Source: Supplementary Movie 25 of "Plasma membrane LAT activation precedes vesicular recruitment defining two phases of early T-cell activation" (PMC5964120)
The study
The authors film Jurkat T cells activated through the T-cell receptor, on antibody-coated coverslips or by B cells, and ask how the adapter protein LAT at the plasma membrane and LAT in intracellular vesicles each take part in activation.

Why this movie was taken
It is one of two examples of vesicle behaviour away from the synapse (the activated cell surface). It appears to be a side view of a Jurkat cell expressing LAT-neon green (green) and Halo-VAMP7, a vesicle marker (red), filmed by lattice light sheet microscopy. Related cells were on stimulatory coverslips, imaged from 5 min after stimulation; this is probably the same but its own legend was not available. The yellow spot probably marks the tracked vesicle; the line is its track, in related movies coloured by time from blue (earliest) to red (latest). Single panel; the printed clock runs from 00:00:00 to 00:01:36 (read as h:min:s). The scale bar reads 3 µm in the first frame and 2 µm in the last, so the magnification changes.

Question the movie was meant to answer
How does an individual VAMP7 vesicle move and behave inside the cell, away from the synapse?

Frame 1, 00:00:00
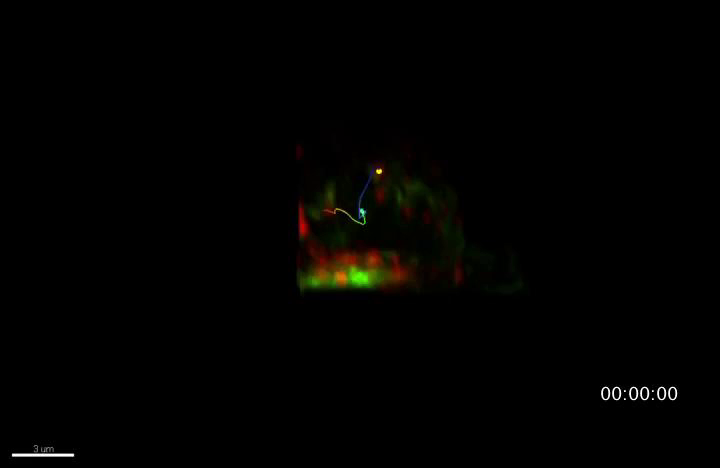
The Jurkat T cell seen here in side view appears already polarised toward its activating surface. LAT, the adapter that ZAP-70 phosphorylates after receptor triggering so that it can recruit signalling partners, is concentrated along the flat base, presumably the synapse. VAMP7 forms a punctate band there and just above, overlapping LAT in places, so vesicles have probably gathered near the contact, though overlap at this resolution cannot show docking or fusion. Fainter LAT outlines the dome of the cell, probably plasma membrane, and scattered VAMP7 puncta lie higher in the cytoplasm.

VAMP7 is a vesicle SNARE. In other work on T cells it supports delivery of vesicular LAT to the synapse, and such vesicles generally travel on microtubules, with dynein carrying them toward the centrosome, which moves close to the synapse upon activation.

The movie asks what one vesicle does away from that contact. The marked VAMP7 vesicle starts high in the cell, roughly 5–6 µm above the base. Its whole path is already drawn: if time-coded as in related movies, it will descend about 2 µm, linger in a small tangle, then run sideways, staying about 3 µm short of the synapse. That would suggest motor-driven runs separated by a pause, but no movement has yet been seen.

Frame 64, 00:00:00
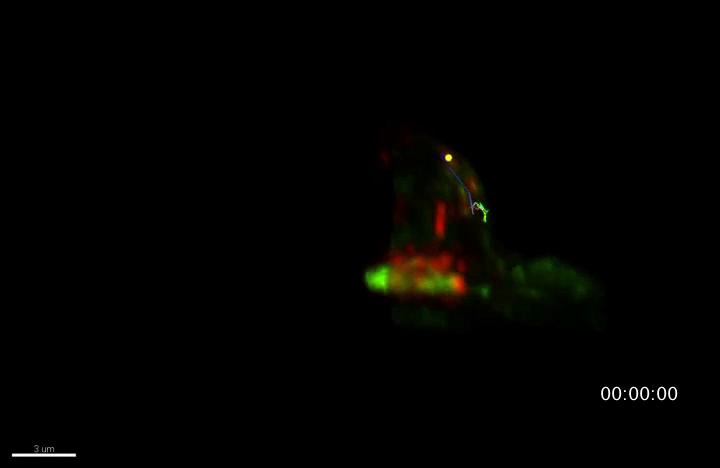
No time passes in the cell here: the clock stays at zero while the volume turns, so the apparent shifts of LAT and VAMP7 are changes of viewpoint, not transport. The new angle does clarify the cell's organisation. LAT still forms a flat layer at the base with VAMP7 vesicles packed just above it, which supports a vesicle pool gathered near the contact. A separate patch of weaker LAT beside the base may be a spread edge of this cell or part of a neighbour.

The marked vesicle and its future path now lie close to the LAT-outlined curved side of the dome, so the coming descent probably follows the cell periphery, perhaps along a microtubule near the cortex. From this angle the descent also runs about 1.3 µm outward while dropping some 2.5 µm. Its full length is therefore nearer 3 µm, because the first view hid the outward part. The later sideways run appears compressed because it points largely along the line of sight. Still no vesicle motion has been seen.

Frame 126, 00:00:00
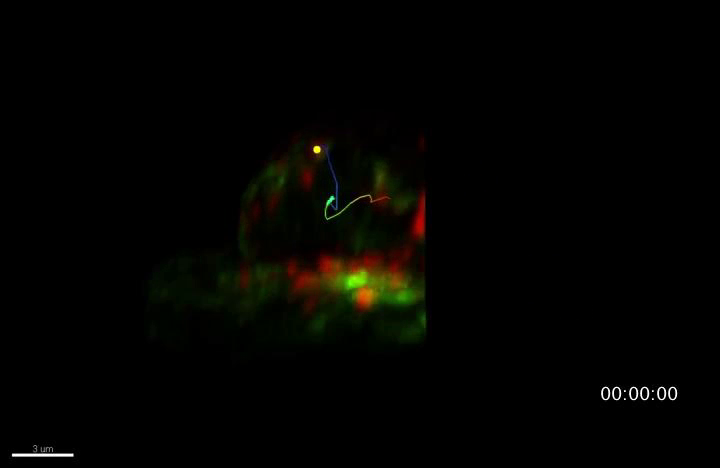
The clock still reads zero, so the cell has done nothing yet; the further turn only shows the geometry the vesicle will move through. Seen broadside, the planned sideways run opens to about 3 µm. The opening view showed the same run from the opposite side at only about 2 µm, so perspective makes lengths depend on distance from the viewer, and the true run is probably a little over 2 µm. It runs roughly parallel to the synapse, about 3 µm above it, after a steep descent of similar length and a compact tangle. The path lies on the side of the cell now facing the viewer, beside the curved membrane of the previous view, so it probably skirts the cell's side rather than crossing its centre. Cortical microtubules could support such a route, but none are labelled.

The path's end appears to touch a tall VAMP7-rich streak at some angles, yet a gap separates them at others, so that contact is projection. The streak may be a tubular compartment or clustered vesicles. Weak LAT now flanks the base on more than one side, which favours a spread margin of this cell, though a neighbour remains possible.

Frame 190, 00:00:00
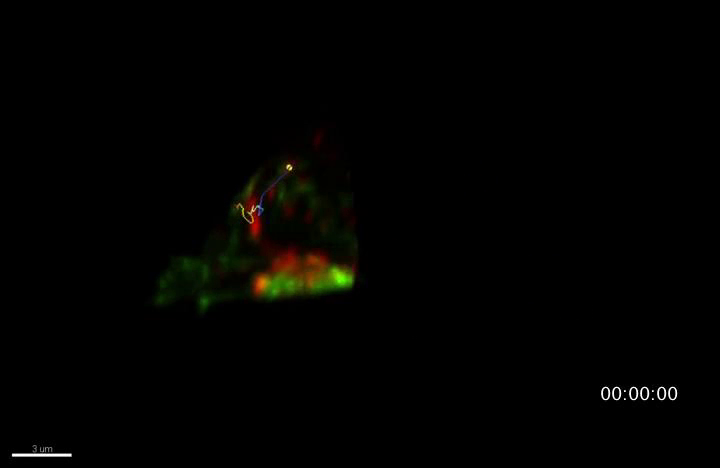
The clock remains at zero, so neither vesicle nor cell has acted yet; turning the stationary cell only refines its layout. Seen nearly along the later sideways run, the vesicle's planned descent is slanted rather than simply steep: it follows the slope of the LAT-outlined dome, dropping a little over 2 µm while shifting about 1.5 µm outward. This strengthens the case for a route just beneath the cell's side, although neither microtubules nor cortex are labelled.

The VAMP7-rich streak stays narrow and upright as the view turns, so it is probably a column, either a tubular compartment or stacked vesicles, rather than a sheet seen edge-on. It crosses the path again here, but the earlier gap still makes that overlap projection.

A thin LAT-positive strand at substrate level now runs from the synapse toward the outlying patch. That fits an adherent extension of this cell, though the thicker patch could still belong to a neighbour.

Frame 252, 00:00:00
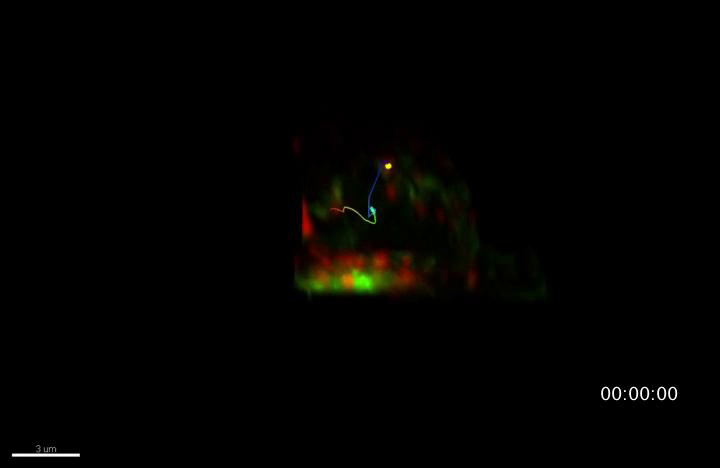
The cell is still at time zero, so neither LAT nor VAMP7 has been transported; only the viewpoint has turned. From here one side of the cell ends in a flat vertical face, while the other keeps its LAT-outlined curve. The imaged volume therefore probably cuts the cell short, and the VAMP7 streak lies against that face. This weakens my earlier reading of the streak as a column: it may be a sliced part of a larger compartment.

The vesicle's path now overlies the label-poor interior, which is probably partly nucleus. The turned views put the path near the curved side of the dome, which from here faces away, so it probably runs behind the nucleus, between it and the membrane, rather than through the middle. About 1 µm separates the path's end from the streak, again arguing against contact.

If the track is time-coded, the half-micron tangle spans much of the middle period, suggesting prolonged confinement between directed runs, perhaps through tethering or opposing motors. The VAMP7 band above the LAT-rich base also resolves into separate puncta, supporting clustered vesicles there.

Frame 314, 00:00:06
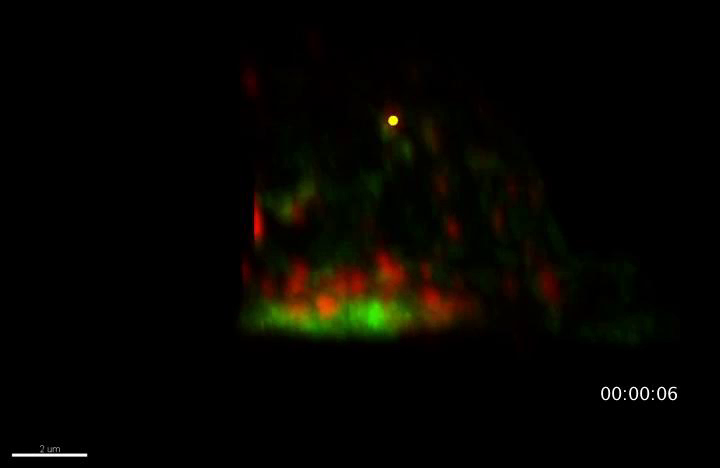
The cell's clock finally runs, and over the first 6 s the marked VAMP7 vesicle only jitters. It hardly moves for 3 s, then shifts about 0.2 µm away from the synapse, ending some 5.2 µm above the LAT-rich base once the zoom is allowed for. It has not begun the descent, so it is probably tethered, or not yet engaged by a productive motor. A weak LAT spot sits against its synapse-facing side at each time point, a first hint of shared cargo.

The cell body changes shape meanwhile. Its steep side beside the outlying LAT patch begins to slope, and LAT at the shoulder of the dome weakens, as if the cell were starting to flatten onto the surface. The punctum just below the vesicle drops and is gone by 6 s. The VAMP7 streak at the cut face collapses within 3 s into a bright body nearly 1 µm lower, then stands up again smaller, without its sloping link to the synaptic band. It is therefore a changeable cluster or tubule that may also slip in and out of the imaged volume. LAT at the base persists, as expected of a sustained contact.

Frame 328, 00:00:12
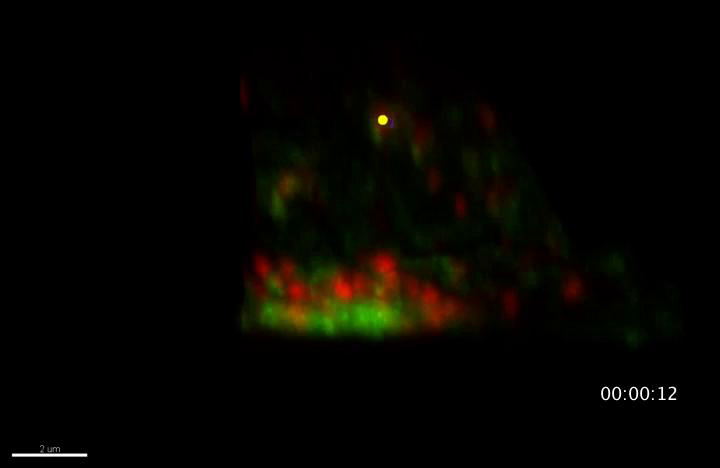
The marked VAMP7 vesicle keeps creeping but has not started a directed run. In two 3 s steps of about 0.15 µm each, it shifts about 0.27 µm sideways, with almost no change in height above the synapse. That is roughly 0.05 µm/s, far below the micron-per-second runs of kinesin-driven vesicles in other cells [PMC7710357]. Confined diffusion, a loose tether or slow drift of the surrounding cytoplasm is more likely. Its short new trail takes the early-time colour, supporting a time-coded track. The LAT spot on its synapse-facing side shifts with it, which makes shared cargo a little more plausible.

Other vesicles behave independently. Toward the sloping side, one VAMP7 punctum below the marked vesicle's level, if matched correctly, rises about 0.6 µm, so not all traffic heads for the contact. A compartment with overlapping LAT and VAMP7 near the cut face also rises and changes shape, possibly carrying both proteins. The VAMP7 streak dims, then disappears, probably by leaving the volume or dispersing. LAT still lines the base while the VAMP7 puncta above it keep rearranging, and the cell's side goes on sloping outward.

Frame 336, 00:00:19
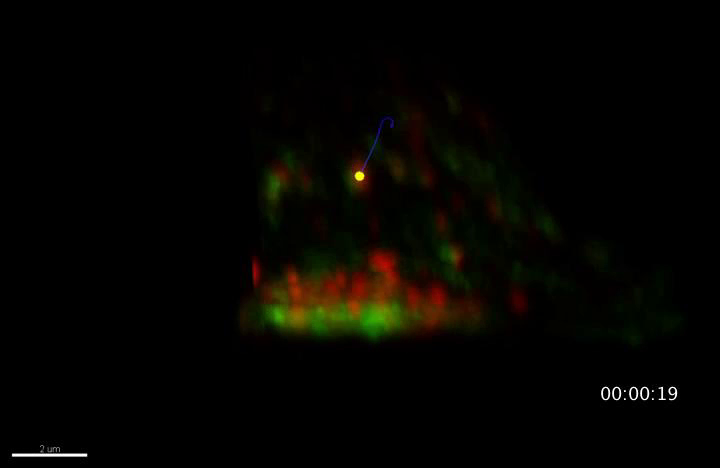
The marked VAMP7 vesicle has switched from creeping to a directed run toward the synapse. It covers about 0.6 µm in the first clock step and about 1 µm in the next, so its speed rises from roughly 0.2 to 0.3 µm/s. These are lower limits, because each is averaged over about 3 s and seen in projection. The nearly straight trail makes diffusion unlikely and favours a motor engaging a microtubule, perhaps dynein if the centrosome lies near the contact, though neither is labelled. The vesicle now sits about 3.8 µm above the LAT-rich base.

The LAT spot on its synapse-facing side runs with it, keeping nearly the same offset over more than 1.5 µm. Two unrelated structures would rarely do so, which makes shared cargo probable. The vesicle also leaves behind a mixed LAT/VAMP7 punctum that had seemed joined to it, so separation is possible.

The vesicle moves away from the dome's sloping side, but its route lay near the curved side facing away from this view, so a cortical path remains possible. The LAT/VAMP7 compartment at the cut face stays at a similar height, and LAT still lines the base, so this run is not bulk flow of the whole cell.

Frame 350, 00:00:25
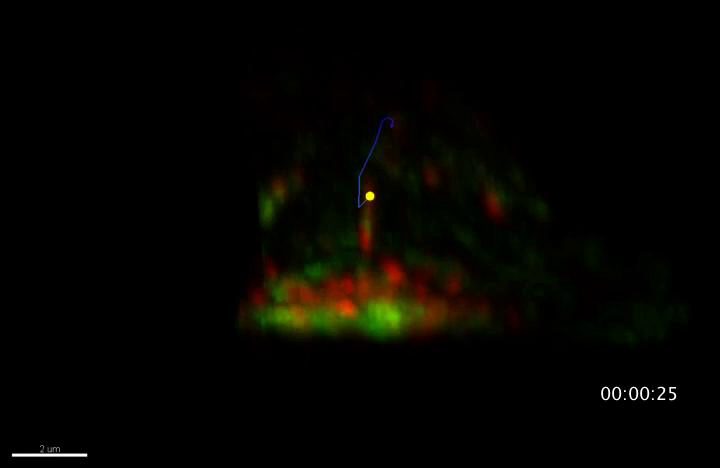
The marked VAMP7 vesicle finishes its run toward the synapse, then reverses. It first drops about 0.8 µm straight down at roughly 0.26 µm/s, reaching about 3 µm above the LAT-rich base, then retreats about 0.4 µm upward and sideways. The reversal fits motor detachment, competition between dynein and kinesin, or an obstacle; purified vesicles carrying both motors reverse without any regulator [PMC10662051]. It probably opens the tangled, confined phase that the track predicted.

An upright structure carrying both VAMP7 and LAT has appeared just below the vesicle. It lengthens to roughly 1.5 µm, and its lower end becomes the brightest VAMP7 in it, edging on to about 2 µm above the synaptic LAT while the marked point moves up. This could be a tubule stretched between opposing motors, or several vesicles queued along one microtubule, though motion during the volume scan may exaggerate its length. If it is one compartment, most of its VAMP7 kept advancing and the reversal may be largely a shift in the tracked point. LAT lies along it, consistent with the LAT that travelled with the vesicle.

At the base, LAT persists and the VAMP7 puncta regroup; fusion is not resolved.

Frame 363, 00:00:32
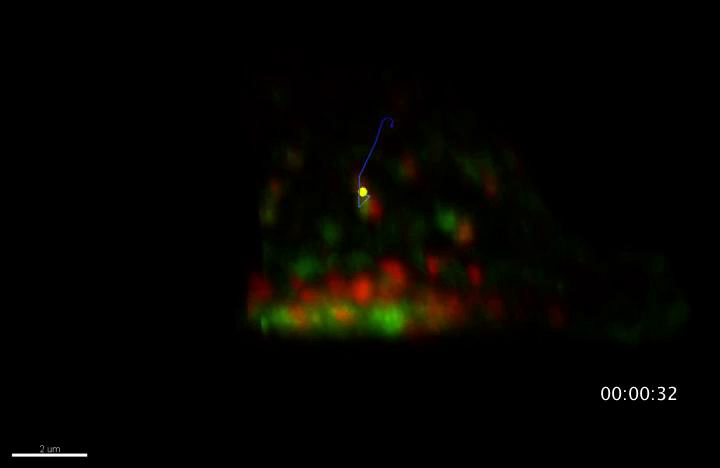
The marked VAMP7 vesicle has entered the confined phase. It shifts about 0.25 µm sideways, then only 0.1 µm, folding its trail into a small triangle about 3.4 µm above the LAT-rich base. Speed falls below 0.1 µm/s and then to about 0.03 µm/s, fitting a stalled motor, balanced opposing motors or a tether.

The LAT/VAMP7 structure below it shortens from about 1.5 to 0.7 µm as its lower end withdraws toward the vesicle. If it is one tubule, it probably lost its pull toward the synapse and recoiled; several vesicles regrouping would look similar. It becomes adjoining LAT-rich and VAMP7-rich parts, and another mixed compartment toward the sloping side separates likewise. That could be sorting or separate neighbouring vesicles. Both pairs are offset in a similar direction, so a delay between channels may contribute, but a VAMP7 punctum higher up has no LAT partner, so a simple misalignment cannot supply one. LAT remains against the marked vesicle, and shared cargo stays probable.

Discrete LAT puncta appear above the VAMP7 band, suggesting some vesicles carry LAT with little VAMP7. LAT at the synapse persists.

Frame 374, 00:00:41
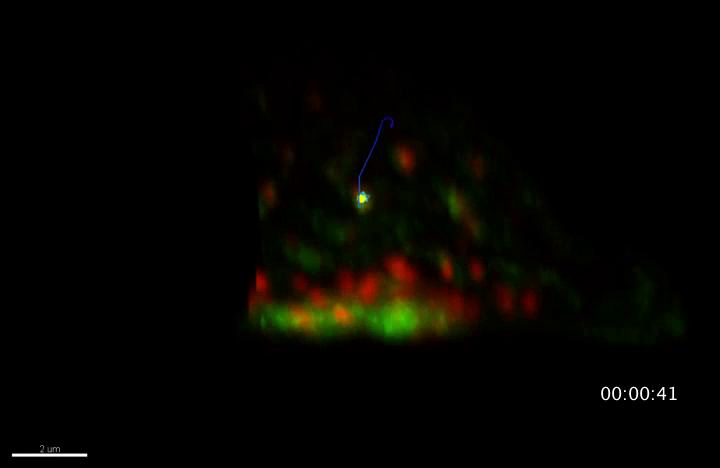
The marked VAMP7 vesicle stays confined rather than resuming its run. It hardly moves for the first 3 s, slips about 0.3 µm toward the synapse, then moves partly back, ending some 3.2 µm above the LAT-rich base, about 0.2 µm from where it began. Its trail folds into a tight knot, which favours a tether or a local cage; balanced opposing motors remain possible.

The VAMP7-rich tip below it fades within 3 s, leaving a compact spot where LAT and VAMP7 largely overlap. A retracting tubule would explain this, but so would a neighbouring vesicle leaving; the overlap agrees with shared cargo.

The mixed compartment toward the sloping side keeps distinct LAT and VAMP7 parts while barely travelling, so channel delay explains that separation less well than I suggested. It then thins into a slanting streak, probably by tubulating or by vesicles lining up. A VAMP7 punctum above the marked vesicle drifts almost half a micron in 6 s, upward and away from the sloping side. The marked vesicle does not follow, so either the cytoplasm is not moving as one or a tether holds this vesicle back. LAT persists at the synapse.

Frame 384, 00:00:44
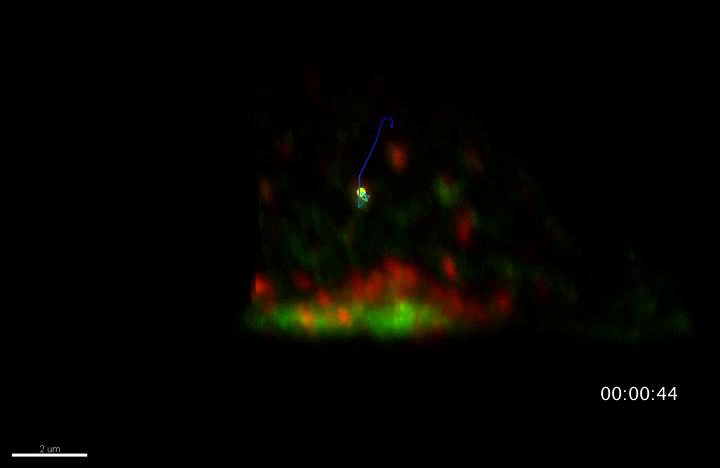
The marked VAMP7 vesicle is still caged. In one 3 s step it moves about 0.2 µm away from the synapse, roughly 0.07 µm/s, back over its own knot to about 3.4 µm above the LAT-rich base. Such retracing favours a tether or tight confinement over a new motor run. The VAMP7 punctum above it slides another 0.2 µm away from the sloping side, again without the marked vesicle. The mixed LAT/VAMP7 halo beneath the vesicle fades, so the case for LAT cargo rests mainly on the LAT that travelled with it during the run.

The slanting mixed streak toward the sloping side resolves into a LAT-rich spot above and a brighter VAMP7-rich body about 1 µm below. A tubule that broke into LAT and VAMP7 portions would look like this. Equally, the VAMP7 punctum lost from just above the synaptic pool may have risen about 1 µm to that site, at a motor-like 0.4 µm/s. That would also explain the added brightness, so sorting is unproven.

The VAMP7 puncta above the persistent LAT layer crowd into a more continuous band; fusion is not resolved.

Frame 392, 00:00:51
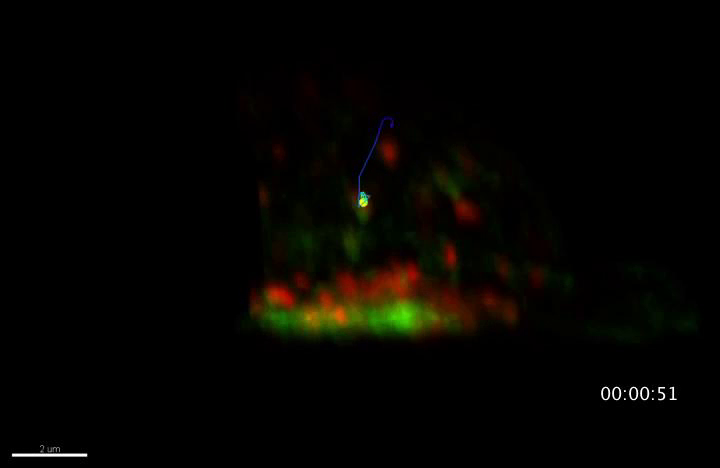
The marked VAMP7 vesicle is still caged, but it uses the full width of its cage. It slips about 0.4 µm toward the synapse in the first clock step, roughly 0.1 µm/s, then barely moves, about 0.1 µm, ending some 3.1 µm above the LAT-rich base. This stays within its earlier range, so a slack tether or brief motor pulls that fail to become a run both fit. The VAMP7 punctum above goes on sliding away from the sloping side, now about 0.7 µm in 16 s, while the caged vesicle makes no net sideways progress; that contrast favours a tether. A mixed LAT/VAMP7 tail reappears beneath it, with a LAT-rich spot about 1 µm lower. These could be vesicles queued on one microtubule, or parts of a tubule.

Toward the sloping side, a VAMP7 body first sits about 0.35 µm lower. A bright one then lies about 0.9 µm higher, touching a stretched LAT streak. If it is the same body, it reversed direction and rejoined LAT, which argues against lasting separation of the two proteins; vesicle exchange remains possible.

A VAMP7 compartment previously clipped at the cut face moves inward, just above the persistent synaptic LAT.

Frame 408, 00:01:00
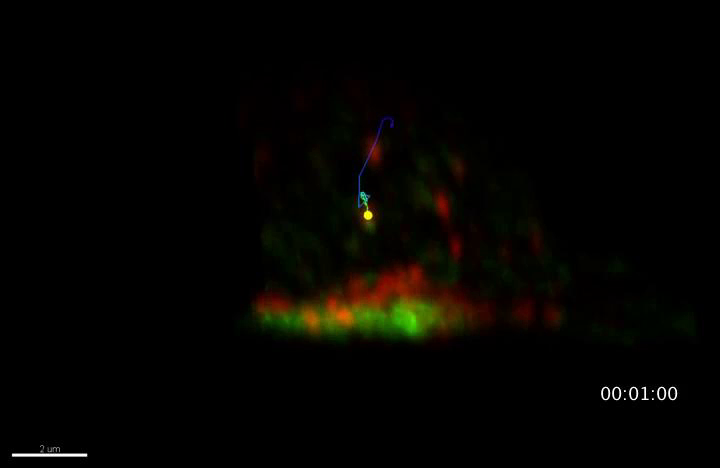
The marked VAMP7 vesicle appears to be slipping out of its cage. It creeps just under 0.1 µm toward the synapse in each of the first two clock steps, then moves over 0.2 µm, about 0.07 µm/s, passing below its whole earlier track to about 2.7 µm above the LAT-rich base. That displacement favours a tether loosening or a motor beginning to win, though the speed remains too low to establish a new run. The LAT-rich spot below it thins and fades, weakening the case for a lasting tubule, but LAT stays against its synapse-facing side.

Toward the sloping side, the VAMP7 body rises about half a micron and then drops, while the punctum below it rises, narrowing their gap from about 1.8 to roughly 1.2 µm. Opposite movements along one line would suit bidirectional traffic on a shared microtubule; no fusion is shown. The associated LAT streak fades, so its rejoining was transient or only overlap. The VAMP7 punctum above drifts 0.4 µm further, across the marked vesicle's old path.

The contact is not static either. The brightest synaptic LAT patch has slid about 1 µm toward the sloping side since 6 s, opposite to the drift above it, while LAT on that flank has withdrawn for now.

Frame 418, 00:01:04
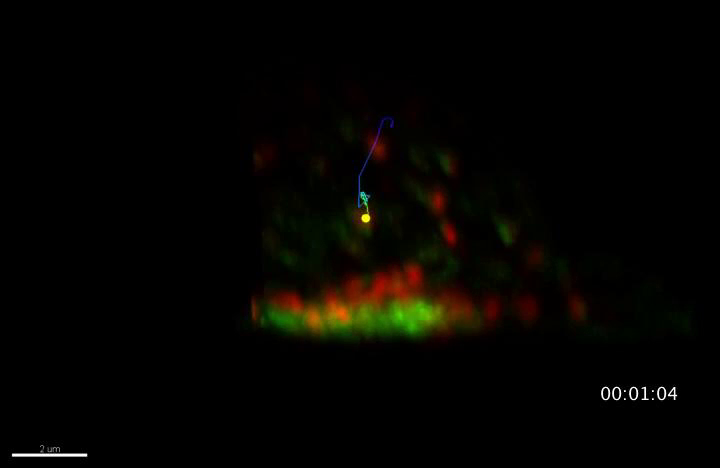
The marked VAMP7 vesicle keeps creeping toward the synapse but does not accelerate. It moves only about 0.1 µm in 3–4 s, roughly 0.03 µm/s, to about 2.7 µm above the LAT-rich base. A motor beginning to win is therefore less likely than I suggested; slow drift on a slackened tether, or a cage that is itself moving, fits better.

Toward the sloping side, both VAMP7 bodies now rise, the lower by nearly 0.4 µm and the upper by about 0.15 µm, so their gap closes slightly to about 1 µm. Their shared direction and alignment suit travel along one microtubule, but weaken my picture of opposing traffic. The VAMP7 punctum over the old path also edges upward, so the marked vesicle is not carried by a common flow.

A LAT-rich spot becomes visible near the slope, perhaps a vesicle entering the volume. At the synapse, the brightest LAT patch looks more diffuse and the VAMP7 band separates into puncta; neither shows fusion.

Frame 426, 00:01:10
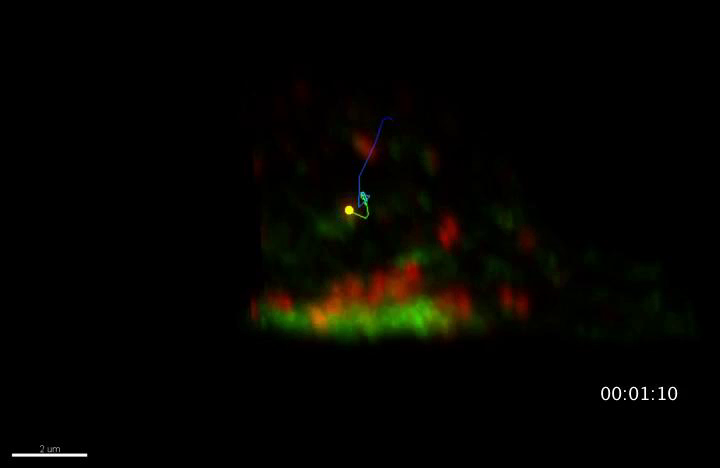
The marked VAMP7 vesicle leaves its creeping descent and steps sideways, away from the sloping side. It covers about 0.4 µm in 3 s, roughly 0.12 µm/s, then only 0.1 µm, ending about 2.9 µm above the LAT-rich base. This probably opens the track's sideways phase, so the downward creep was not a lasting return toward the synapse. A brief motor pull fits the first step. However, the VAMP7 punctum higher up drifts nearly as far in the same direction, more steadily, as it has done since about 35 s. The vesicle may therefore have come off a tether that held it back for half a minute and joined a local cytoplasmic drift already under way.

The two VAMP7 bodies toward the sloping side first slip slightly toward the synapse together, then are replaced by one broader, two-lobed body near the lower site. The upper may have travelled down about 0.8 µm to join its neighbour, or simply left the volume; fusion is unproven.

A diffuse LAT patch appears beside the marked vesicle, and another above the VAMP7 band. Synaptic LAT brightens again, so its earlier diffuseness was only fluctuation.

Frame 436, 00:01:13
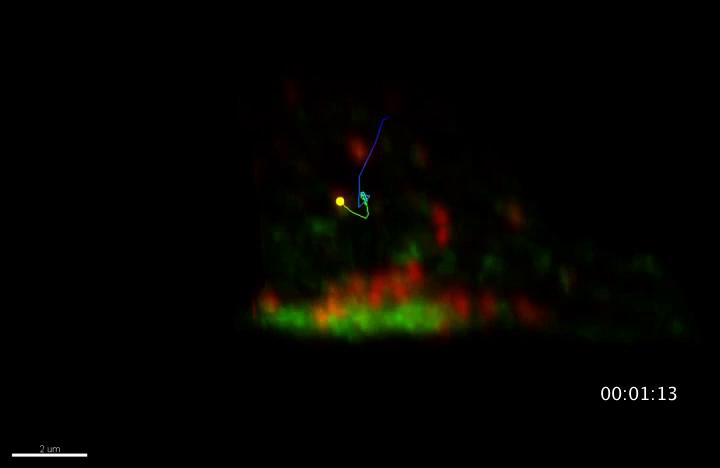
The marked VAMP7 vesicle continues sideways, but now angles away from the synapse, covering about 0.34 µm in 3 s, near 0.11 µm/s, and reaching about 3.1 µm above the LAT-rich base. Much of the sideways part is probably not its own: VAMP7 and LAT puncta across the upper cell shift 0.15–0.3 µm the same way while the base holds still, as if the cell body leaned or its cytoplasm sheared over a fixed contact. The rise is less easily shared, since the VAMP7 punctum above sinks slightly, so a weak motor pull may add to the drift.

The VAMP7 body toward the sloping side narrows and resolves into two stacked lobes, which favours two adjoining vesicles over the fusion I left open. The LAT patch beside the marked vesicle is left about 0.8 µm away, so it was probably a neighbour, not cargo. At the synapse margin, two paired VAMP7 puncta appear to separate along the base.

